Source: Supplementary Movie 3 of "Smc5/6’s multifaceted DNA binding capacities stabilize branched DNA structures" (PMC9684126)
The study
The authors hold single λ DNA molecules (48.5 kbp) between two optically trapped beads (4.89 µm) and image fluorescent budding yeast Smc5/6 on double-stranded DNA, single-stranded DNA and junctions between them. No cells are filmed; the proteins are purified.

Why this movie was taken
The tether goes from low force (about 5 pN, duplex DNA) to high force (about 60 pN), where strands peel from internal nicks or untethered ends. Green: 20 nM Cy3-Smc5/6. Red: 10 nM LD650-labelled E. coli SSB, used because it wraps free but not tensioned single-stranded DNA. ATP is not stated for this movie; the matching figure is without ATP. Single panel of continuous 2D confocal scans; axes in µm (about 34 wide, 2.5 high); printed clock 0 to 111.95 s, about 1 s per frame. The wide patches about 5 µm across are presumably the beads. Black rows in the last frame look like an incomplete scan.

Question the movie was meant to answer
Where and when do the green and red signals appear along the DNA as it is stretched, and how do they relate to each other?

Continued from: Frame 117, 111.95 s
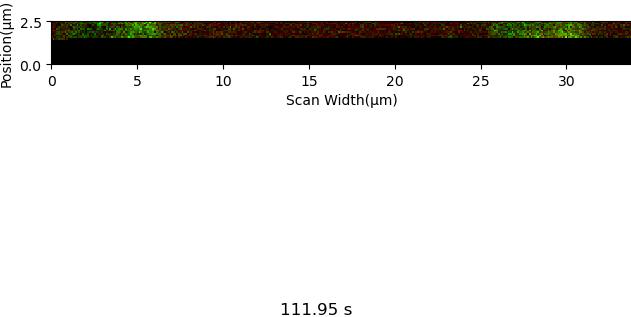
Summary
One λ DNA molecule held between two beads is stretched until its strands peel apart, offering duplex, single strands and junctions to Smc5/6 and SSB together. The DNA straightens, passes its contour length at about 7.7 s and is probably on the overstretching plateau by 8.7 s, with neither protein visibly bound. At 9.65 s, SSB forms a focus near the moving bead, marking loose strand. The focus lags as the bead moves on, consistent with a junction retreating along the DNA. Pulling ends by about 11.6 s with the gap near 20 µm, and this junction then stalls. Weaker SSB sites appear beside the stationary bead and between about 8 and 13.7 µm, probably at nicks; the one beside the bead creeps about 0.4 µm away from it until about 55 s, so some peeling probably continues at that end. Faint Cy3 lies on the strand beyond the main focus from about 12.5 s. Smc5/6 is clear at the focus from 17.37 s, climbs gradually from about 35 to 67 s, steps up again near 97 s and is still present at 110.99 s. It also builds up beside the stationary bead by about 74 s and at 9.5 µm from about 86 s, as SSB signal slowly fades at most sites. The last scan, at 111.95 s, stops before reaching the tether.

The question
The movie answers this partly. SSB appears first, at 9.65 s, only after the DNA is stretched past contour length. Cy3 follows within about 3 s as a faint spot on the SSB-poor strand beside the main focus (15.44 s) and about 8 s after SSB at the focus itself (18.34 s). It later rises at the other two brightest SSB sites and stays weak near 12–14 µm. SSB-free duplex gathers no lasting Cy3 over about 100 s of stretching. Thus Smc5/6 co-localizes with SSB-marked peeled sites, but not in proportion to SSB. Another single-molecule study likewise found Smc5/6 depleted on duplex and enriched on RPA-covered single strand and junctions [PMC9756111]. The movie does not separate junction from loose strand or show that SSB recruits Smc5/6. Nor does it show that Smc5/6 cannot bind duplex: the companion recordings, both with ATP, show wild-type complex without SSB, or an ATPase mutant with RPA, along slack duplex within seconds.

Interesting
1. Smc5/6 rises several-fold at the main focus over about 80 s without visible new peeling there, while SSB signal falls by about 30% and free SSB haze stays constant. This could mean slow net binding, SSB limiting access, or Cy3 brightening as nearby LD650 acceptors bleach. The opposite trends are well supported in this one molecule, their cause is not. Test: vary Smc5/6 concentration, omit SSB, add ATP, and excite each dye alternately.

2. Before Smc5/6 is clear at the main focus, a weak Cy3 spot lies 1 µm, then 0.4 µm, bead-side of it, on strand that is probably under tension. It may be a complex moving to the junction, or several separate bindings; the spot is moderately certain, the movement a guess. Weak Cy3 recurs there after about 92 s. Test: faster line scans at single-molecule labelling, with flow across the tether to pull loose strand aside.

3. Peels change after pulling stops: the SSB spot beside the stationary bead moves away by about 0.4 µm and the 9.5 µm spot by 0.3 µm, while beads and main focus stay fixed and SSB near 11 and 13.6 µm fades. Probably one peel grows as short ones close. The shifts are well measured, the re-annealing inferred. Test: record force alongside, and repeat with known nick positions.

